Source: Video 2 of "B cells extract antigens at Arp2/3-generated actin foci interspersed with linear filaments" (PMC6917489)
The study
B cells take up antigen displayed on other cells' membranes by forming an immune synapse and pulling with their actin-myosin cytoskeleton. The authors image F-actin in synapses of mouse B cells and a human B cell line, and test how actin organisation relates to antigen uptake.

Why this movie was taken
It is part of the basic description of untreated cells. A live primary mouse spleen B cell expressing Lifeact-GFP (labels F-actin) interacts with a plasma membrane sheet, a soft substrate left on glass after sonicating HEK293T cells. The sheet carries a surrogate antigen, anti-Igκ F(ab')2 labelled with AlexaFluor647, which binds the B cell receptor. Imaging is dual-colour TIRF, so only the contact plane near the glass is seen. Left panel: antigen (grey). Middle: Lifeact (grey). Right: overlay, antigen magenta, Lifeact green. The clock is minutes:seconds, from 00:00 to 18:30. Circles are added by the authors to mark places of interest. No scale is given.

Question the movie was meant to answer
How are F-actin structures and antigen arranged relative to each other in the synapse over time?

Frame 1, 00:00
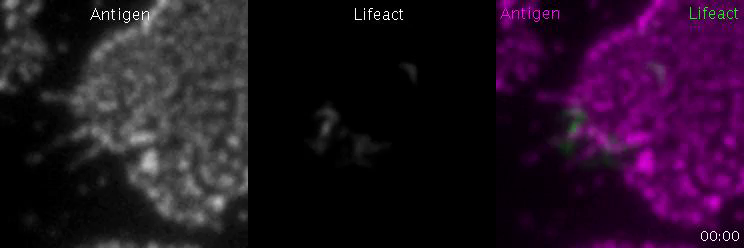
A B cell samples antigen through its B cell receptors (BCRs). Here, anti-Igκ on a soft plasma membrane sheet binds the receptor's light chain and stands in for antigen. In other work, BCR engagement triggers signalling that drives Arp2/3-dependent branched actin growth, so the cell spreads, while myosin II contractility and actin remodelling gather antigen into clusters and pull some of it off the presenting membrane for internalisation. Because the sheet is flexible and can be deformed or torn from, the experiment can ask whether particular F-actin structures form where antigen is being gathered and extracted.

At this moment the B cell is only beginning to make contact. Lifeact reports a few small, faint, separate F-actin patches, most of them along the ragged edge of the sheet, with one further in, rather than a continuous spread footprint. These are probably the tips of microvilli or small ruffles touching down, with the rest of the cell's cortex still beyond the reach of TIRF. The antigen is spread over the whole sheet in a mottled pattern that continues far from any F-actin, so this unevenness most likely belongs to the sheet itself. No antigen gathering can yet be attributed to the B cell.

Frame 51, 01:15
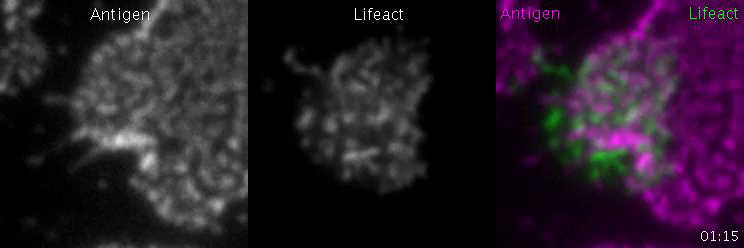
The B cell has spread and begun to pull on the sheet. Spreading is abrupt: between 00:15 and 00:30 the scattered touchdown points give way to a broad F-actin footprint, which largely fills in by 00:45. This fits BCR-triggered actin polymerisation, probably Arp2/3-driven, although the cortex settling into TIRF range would contribute. The cell also extends past the sheet edge onto antigen-free glass, so spreading is not confined to antigen. After that the outline changes less while the actin inside keeps remodelling, and by 01:15 it is a mesh of small foci and short ribbons.

Antigen responds later. From about 01:00, the antigen-bearing strands at the sheet's ragged edge under the cell draw together into a bright band, while the sheet beyond the cell stays unchanged. The band lies mostly beside the strongest F-actin rather than beneath it. The cell is probably dragging and folding the membrane, so the brightening may be bunched sheet as much as BCR-gathered antigen; no extraction is evident yet.

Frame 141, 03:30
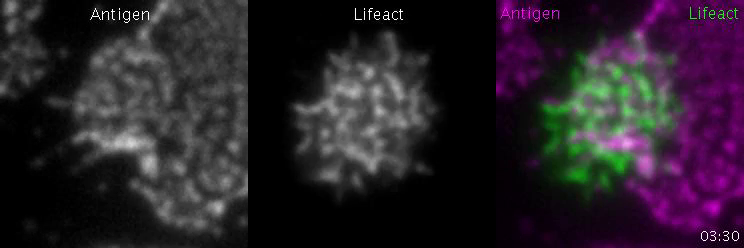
The B cell has stopped spreading and is now turning over actin within a contact of roughly constant size. Lifeact foci, ribbons and small ring-like shapes rearrange so much between successive views that few can be followed, so the network is rebuilt within tens of seconds or less, probably by continual branched polymerisation and disassembly. The margin also changes, from broad ruffle-like edges to many short spikes by 03:00–03:30, probably filopodia or microvilli probing the substrate. By 03:30 the interior is a brighter lattice of connected foci, from more F-actin, closer contact, or both.

Antigen changes far more slowly. The folded band at the sheet edge persists without clear further growth, so the early pull has not continued at the same rate. Late in the interval, antigen under the cell becomes coarser, with brighter strands near the sheet-side margin, a first hint of local gathering. F-actin still largely interdigitates with antigen, and no extraction is evident.

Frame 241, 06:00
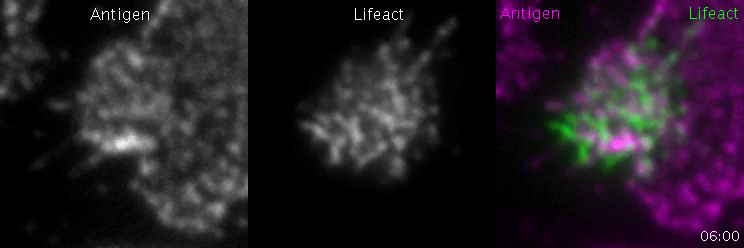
The B cell has resumed pulling, and the antigen it holds at the sheet edge is becoming more compact. The folded band is little changed until about 04:45, then is brighter from 05:00 and has tightened into a shorter, denser bar by 06:00, while the strand linking it to the neighbouring sheet edge fades. Actomyosin tension is the probable cause, though myosin is not labelled and further folding would also concentrate signal. The antigen stays in the contact plane, so there is no sign of uptake. Most of the coarser strands noted earlier have not become stable clusters, but from about 05:00 one antigen spot stands out and stays in place near the margin opposite the bar, at about two and a half times the brightness of the distant sheet. This is an early sign of gathering at a second site.

F-actin keeps reorganising much faster than antigen. The footprint narrows modestly as the lattice gives way to transient foci and small rings, then by 06:00 to branched ribbons flanking the bar, which itself remains mostly antigen-dominated. Meanwhile a long, thin process, probably filopodial, reaches out over the sheet from 05:30, so the cell still probes while its main contact contracts.

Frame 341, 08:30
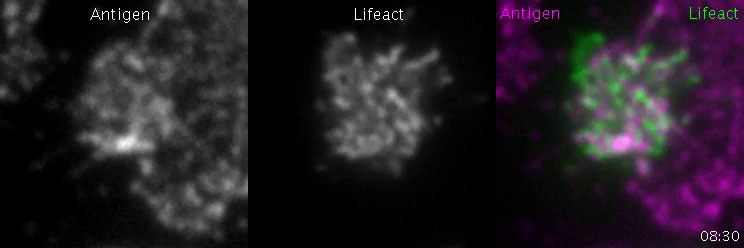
The B cell is holding its gathered antigen under roughly steady tension while its actin network keeps rebuilding. The antigen bar stays in place with only modest changes in shape and brightness, so the tightening seen by 06:00 did not become sustained inward transport. At 08:30, antigen beneath the sheet-facing side of the contact looks brighter and patchier, which could be local gathering or sheet buckling. Nothing shows antigen leaving the contact plane.

F-actin shifts from branched extensions reaching past the bar at 06:15 to bright, separate foci around 06:45–07:30, then to more connected ribbons by 08:30. Probably Arp2/3-driven assembly and rapid disassembly sustain this turnover. F-actin overlaps part of the bar around 08:00, but the overlap is brief and no extraction follows.

The margin beyond the bar has withdrawn by 08:00. By 08:30 a dim, broad protrusion, probably a lamellipodium, spreads onto largely antigen-free glass at the opposite end, so probing is being redirected.

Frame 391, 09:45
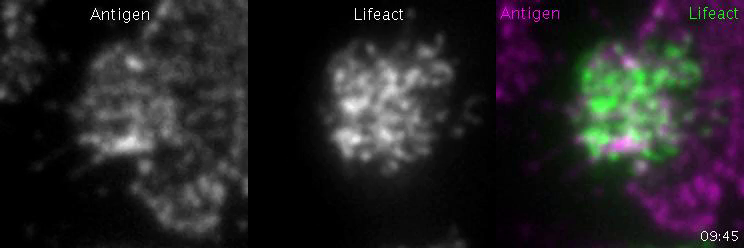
The B cell is strengthening its hold on antigen at a second site while its grip on the first eases briefly and then tightens again. The antigen focus near the margin opposite the bar, already distinguishable from about 05:00, becomes clearly brighter from 09:00, rising from just under three to nearly four times the brightness of the distant sheet by 09:30, and stays in place among surrounding F-actin. This is probably a local BCR-antigen cluster or a small pinch of sheet. The bar is dimmest at 08:45–09:00 and has recovered most of its brightness by 09:45. The brighter antigen on the sheet-facing side has faded without forming a cluster, which favours transient buckling there. None of these changes alone shows uptake.

The actin network passes from elongated ribbons at 08:45 through a shifting mesh to thick, bright foci by 09:45, strongest on the side away from the sheet. More polymerisation or closer cortical contact could explain this.

The protrusion seen at 08:30 has gone by 08:45, so it was not a lasting redirection. Brief extensions then appear past the bar at 09:15 and over the sheet at 09:30, consistent with probing in all directions. From 08:45, separate and changeable Lifeact contacts also flicker beyond the sheet lobe, probably from a neighbouring B cell.

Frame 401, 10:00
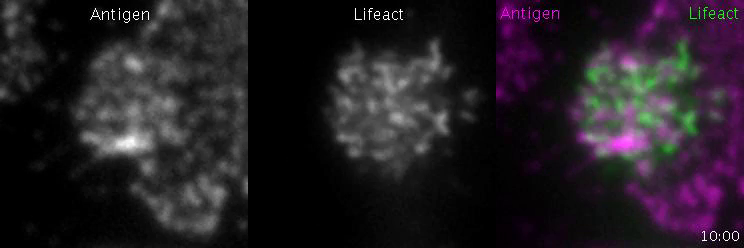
The B cell has taken down its thick actin foci within one 15-second interval and replaced them with a thinner, more open network. The bright Lifeact masses on the side away from the sheet are gone, and dimmer short ribbons and small foci now spread more evenly across a footprint of similar size. Rapid filament disassembly with new branched assembly probably explains this. The cortex lifting slightly from the contact plane could also lower the signal, but antigen does not dim with it, so a general loss of focus is unlikely. The sheet-facing margin now carries some of the stronger F-actin, including a short process extending outward.

Antigen stays put through this turnover. The bar is brighter again, continuing its recovery, with no more F-actin over it than over the average part of the contact, so its easing around 09:00 was a brief fluctuation rather than a lasting release. The second focus persists at the opposite margin. Gathered antigen therefore outlasts the individual actin structures around it, and no uptake is evident.

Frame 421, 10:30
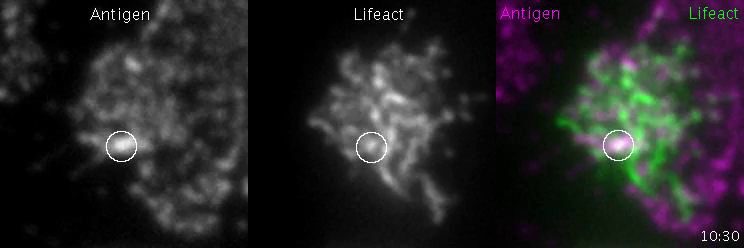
The B cell now places an F-actin focus directly on its gathered antigen while reaching out over the neighbouring sheet. At 10:00 and 10:15 the antigen bar lay mostly beside F-actin. By 10:30 a compact, moderately bright Lifeact focus coincides with its brightest part, the spot the authors circle. The bar was equally bright earlier with little Lifeact over it, so bleed-through is unlikely. The focus is probably local, Arp2/3-driven branched actin that could help deform or pinch the membrane there. The bar shows no clear change in brightness or length as the focus forms, and the antigen remains in the contact plane, so this is a candidate extraction site with no uptake yet.

Elsewhere, F-actin first concentrates centrally at 10:15, with an isolated strand touching the sheet lobe beyond the bar, which might belong to the neighbouring cell. By 10:30 long ribbons extend past the bar toward and over that lobe, perhaps bundled, formin-built filaments or ruffle edges. The second antigen focus stays in place.

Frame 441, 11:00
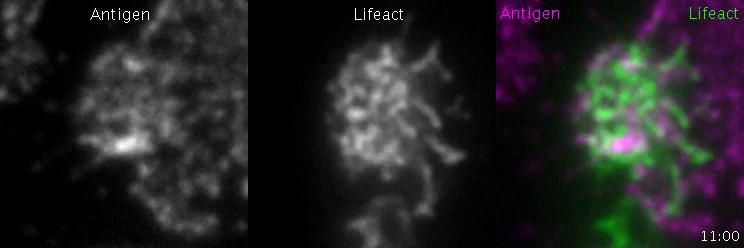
The B cell has drawn its main contact into a rounder, denser actin network while sending several thin processes over the sheet. The spike on the antigen-free side has gone by 10:45. By 11:00 the sheet-facing ruffles and ribbons have resolved into separate strands, some widened or forked at their tips, probably filopodia or ruffle remnants probing or anchoring to the sheet.

At the antigen bar, the circled Lifeact focus merges into a mesh by 10:45. By 11:00 a curved F-actin ribbon partly borders and overlaps the antigen, so actin assembly around this site continues although the original focus was short-lived. It might help pinch or brace the membrane. The bar stays bright and elongated throughout, so the focus came and went without changing it, and it shows no uptake.

A separate Lifeact-positive contact appears on nearby antigen-free glass, as a smooth crescent at 10:45 and irregular branches by 11:00. It is probably a second B cell, perhaps the one whose edge flickered beyond the lobe from 08:45.

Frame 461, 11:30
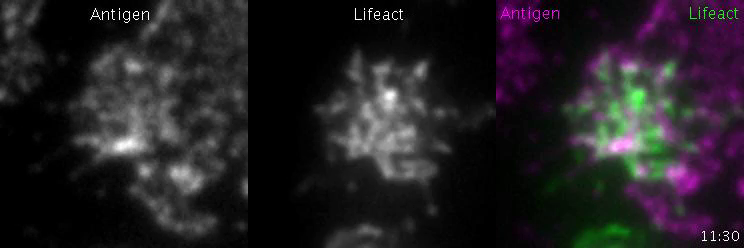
The B cell has swapped its long probing processes for a broader protrusion, and antigen is bunching at a new site beside it. By 11:15 the strands over the sheet have broken up into short rods and dots, so they were not lasting anchors. By 11:30 a looped, ruffle-like F-actin extension reaches past the bar onto the sheet lobe. Antigen just at its tip brightens into a compact patch, slightly closer to the cell than a weaker bright spot at 11:15. The protrusion is probably pulling or buckling the sheet there, perhaps with local BCR clustering; persistence would separate gathering from another transient fold.

The main network thins at 11:15, then regains a dense mesh and a very bright central focus by 11:30. No antigen cluster lies under that focus, so strong actin assembly does not require gathered antigen. The old bar and second focus persist without visible uptake. The neighbouring contact passes from branches through dots to a crescent, consistent with a second cell probing.

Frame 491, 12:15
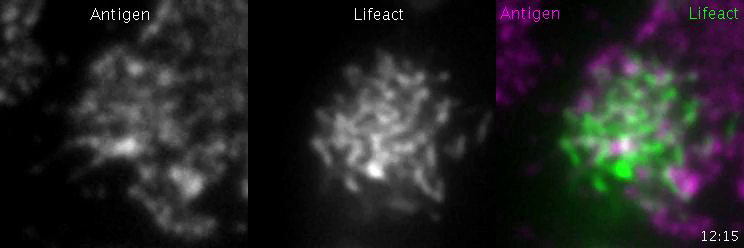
The B cell has replaced its looped protrusion with a rounder, evenly filled contact, and actin is now building strongly beside its oldest antigen. By 11:45 the loop has broken into short rods and the bright central focus is gone. By 12:00 a dimmer mesh of small rings and curved ribbons fills the space toward the sheet lobe, and by 12:15 it is a brighter maze of ribbons. This fits continued rapid, probably Arp2/3-driven turnover.

At 12:15 an intense Lifeact focus sits just outside the antigen bar, joined to it by F-actin that overlaps its brightest part. The bar is also shorter and dimmer. The actin might be pinching or lifting the membrane there, but the bar has dimmed and recovered before, so uptake cannot be inferred. The lobe patch outlasts the protrusion, dimming at 12:00 and partly recovering, so it did not need that particular structure to persist.

The neighbouring contact enlarges at 11:45, shrinks by 12:00 and is gone by 12:15, so the probable second cell only touched down transiently.

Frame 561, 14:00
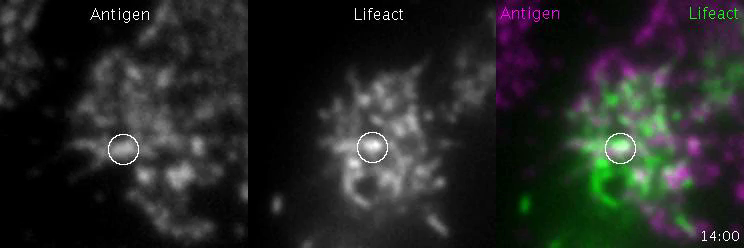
The B cell repeatedly assembles F-actin on its oldest antigen, and twice that antigen dims beneath a compact focus. The intense neighbouring focus is gone by 12:30, while the bar stays bright through 13:15 beneath a changing mesh. At 13:30 a small Lifeact focus sits at the circled site and the bar is dimmer. At 13:45 the focus is absent and the bar is fully bright again, and at 14:00 a larger, brighter focus coincides with a deeper dimming, about a quarter below 13:45. The lobe patch remains bright, so bleaching or general defocus is unlikely. Local, probably Arp2/3-driven actin may be lifting or flattening the bunched membrane. The recovery at 13:45 shows that at least the first dimming was reversible, so neither amounts to uptake, and no internalised antigen is visible.

Elsewhere the dense mesh opens into separate foci, and the cell's margin draws back from the side of the second antigen focus. That focus starts to dim at 14:00, with no F-actin focus on it. A looped, ruffle-like protrusion extends onto antigen-free glass beside the bar. A diffuse Lifeact patch also appears over the distant sheet from about 13:00, perhaps another cell making contact.

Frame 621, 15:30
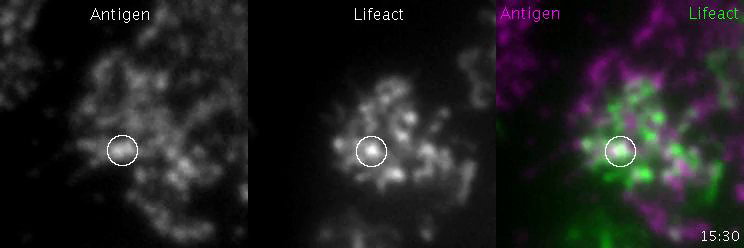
The B cell keeps rebuilding F-actin at its oldest antigen, while it loses its second antigen focus as its margin withdraws from that side. At the bar, the 14:00 focus is smaller and dimmer by 14:15 and merges into a mesh at 14:30. A focus returns at 14:45, weakens, gives way to a branched ribbon at 15:15, and is compact and bright again at 15:30. BCR signalling in the gathered antigen may repeatedly seed Arp2/3-driven assembly there, though foci also form away from antigen clusters. The bar recovers partly after 14:00 but is mostly dimmer than at 13:45. Its brightness is similar at 15:15 and 15:30, so the renewed focus removes no obvious antigen.

The second focus collapses by 14:15, having lost about a third of its brightness since 13:45, and does not return there by 15:30, while antigen at the nearby sheet rim is unchanged. A weaker spot appears slightly further in from the margin and brightens. The cluster may have been dragged inward, released or partly taken up, and TIRF cannot separate these. A dark gap in the antigen deepens beside it.

A short-lived protrusion onto antigen-free glass at 15:15 is withdrawn by 15:30 as the mesh condenses into separate foci. The lobe antigen divides into several spots without losing peak brightness. On the glass, a large looped F-actin outline appears by 14:45 and largely disappears by 15:00, probably a neighbouring cell probing again.

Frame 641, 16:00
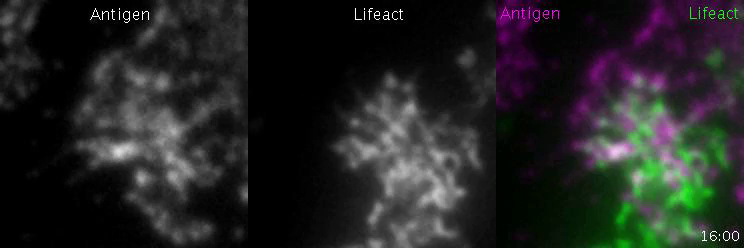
The B cell has dissolved its separate actin foci and shifted its contact toward the sheet lobe, again leaving its oldest antigen in place. By 15:45 the compact focus at the circled site has given way to a bright F-actin band lying along much of the antigen bar, within a finer mesh edged by long, curved ribbons. By 16:00 the band is weaker and the ribbons have reorganised into a radiating, spiky network. Meanwhile the margins facing away from the lobe withdraw, so the cell is moving its contact and not simply extending over the lobe. This speed fits Arp2/3-driven assembly with rapid disassembly.

The antigen bar is bright and elongated at both times, back to its brightness before the 14:00 dimming when compared with the surrounding sheet. It recovers under the bright F-actin band, so dense actin at this site does not by itself dim the antigen, and there is no visible uptake from the bar.

By 16:00, dense F-actin partly surrounds the nearer lobe antigen and approaches separate branches farther out. These might belong to the probing neighbour, so the boundary between the cells is uncertain on that side. The lobe antigen shows little matching compaction.

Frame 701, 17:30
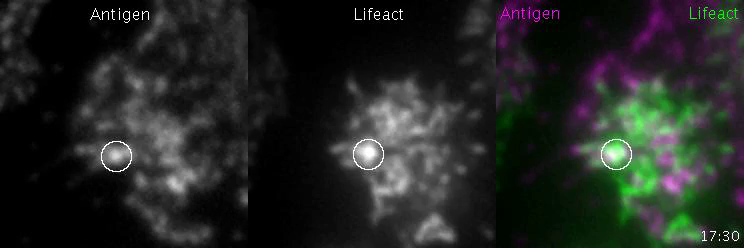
The B cell has concentrated actin into a single very bright focus on its oldest antigen, the most intense it has built there. At 17:15 this site held only moderate ribbons, so the focus formed within about 15 seconds, probably by a burst of local Arp2/3-driven assembly. The antigen beneath it does not dim: relative to the surrounding sheet, the middle of the bar is as bright as at 17:15 and the parts either side are almost unchanged. A strong actin focus can therefore form on gathered antigen without visibly moving it out of the contact plane.

The bar does dim at 16:15, when a small F-actin loop lies over it, recovers by 16:30, and dims more weakly at 16:45 before recovering again. With no compact focus present at those times, reversible deformation of the sheet is plausible, but it does not track the amount of actin.

Elsewhere, the spiky network has become a rounder, finer mesh with short marginal spikes, and the contact keeps its position shifted toward the lobe. The dense F-actin around the lobe withdrew by 16:15, and later contacts there were brief, while lobe antigen persists with little compaction. A faint, diffuse Lifeact contact develops from about 16:30 over a separate antigen patch on the glass, probably another cell.

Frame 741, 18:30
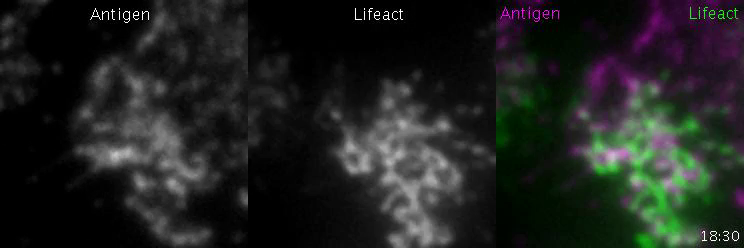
The B cell has dismantled its brightest actin focus and ends the movie still holding the antigen beneath it. By 17:45 the focus is much smaller and the antigen bar remains long, slightly dimmer than at 17:30; by 18:00 only mesh remains there, and by 18:15 the bar is as bright as before relative to the surrounding sheet. Even the most intense focus therefore kept its full size for under about 30 seconds and left no visible antigen loss, although small amounts of uptake could go undetected.

Actin then thickens into a dense network of curved ribbons by 18:15 and opens by 18:30 into linked rings and arcs. Some border antigen patches, including the bar, whose brightest part lies within or beside a loop. This is probably Arp2/3-driven assembly with rapid disassembly, and such arcs could brace or squeeze the membrane. F-actin also extends across the lobe antigen to the small contact beyond it, so the cell boundary is again unclear.

Over the whole movie, individual actin structures rarely survive from one 15-second view to the next, while gathered antigen persists for minutes. From about 12:15, however, the oldest antigen is nearly always among the most F-actin-rich places in the contact, so the cell keeps returning actin to it.

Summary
The B cell binds anti-Igκ through its BCRs, which probably triggers Arp2/3-driven actin assembly, spreading and actomyosin pulling on the flexible sheet. A few Lifeact patches touch down at 00:00, and the cell spreads between 00:15 and 00:45. From about 01:00 it draws antigen-bearing strands at the sheet edge into a bar, which tightens by 06:00 and persists to 18:30. A second antigen focus is distinguishable from about 05:00, brightens at 09:00 and collapses between 13:45 and 14:15. A patch on the sheet lobe gathers from 11:30. F-actin is rebuilt between one 15-second view and the next as foci, ribbons, rings and meshes, while probing processes extend and withdraw (prominent at 11:00). Foci form on or beside the bar at 10:30, 13:30, 14:00, 14:45, 15:30 and, most intensely, 17:30. The bar dims clearly under those of 13:30 and 14:00 but not at 10:30 or 17:30, also dims without a compact focus at 16:15, and recovers each time. Demonstrable uptake is not seen. From about 11:00 to 16:00 the contact also shifts toward the lobe, its opposite margin withdrawing by about a third of a cell diameter after allowing for image drift.

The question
The movie answers this partly, and the arrangement changes with time. For the first 10 minutes F-actin forms a dynamic mesh that interdigitates with antigen, with almost no correlation between the two beyond chance. From about 11:00 the two become modestly but consistently correlated, even away from the bar. From 12:15 the bar is nearly always among the most F-actin-rich places in the contact, although each focus on it is brief (10:30, 14:00, 17:30). Linked rings and arcs partly surround antigen patches at 18:30. A bright focus at 11:30 has no antigen cluster beneath it, so the association is not obligatory. The movie does not show whether foci extract antigen, because TIRF cannot follow antigen lifted out of the contact plane, the sheet itself folds, and 15-second sampling is slower than actin turnover, which takes seconds in the study's faster recordings. One cell also cannot show how often foci meet antigen.

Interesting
1. F-actin keeps returning to the bar late in the movie, yet antigen brightness does not track the amount of actin there. BCR signalling may favour assembly at gathered antigen, but in the study's movies foci also form on anti-MHC substrates, so antigen is not needed to make them. I am fairly sure of the enrichment and unsure of its cause or mechanical effect. Test it with second-scale imaging, a membrane dye, a signalling reporter, and Arp2/3 or formin inhibition.

2. The second focus loses about a third of its brightness within 30 seconds and does not recover there for several minutes, while antigen at the nearby rim is steady and a weaker spot appears slightly further inward. The antigen gap beside it also deepens after about 12:00, as F-actin leaves that area. In the study's Ramos-cell uptake movie a compact cluster likewise disappears within seconds, but here dragging, release or tearing are equally possible. Confidence that antigen was rearranged is good; confidence in uptake is low. Test it with a sheet-membrane marker, a force-release antigen sensor and 3D imaging of internalised antigen.

3. The contact moves toward the lobe while the bar stays behind, so the cell may be crossing the sheet without carrying its oldest gathered antigen. The withdrawal of the margin opposite the lobe, away from the neighbouring contact, makes this more likely than an effect of the neighbour alone. Confidence is moderate. Test it by mixing differently labelled B cells and tracking each cell body.

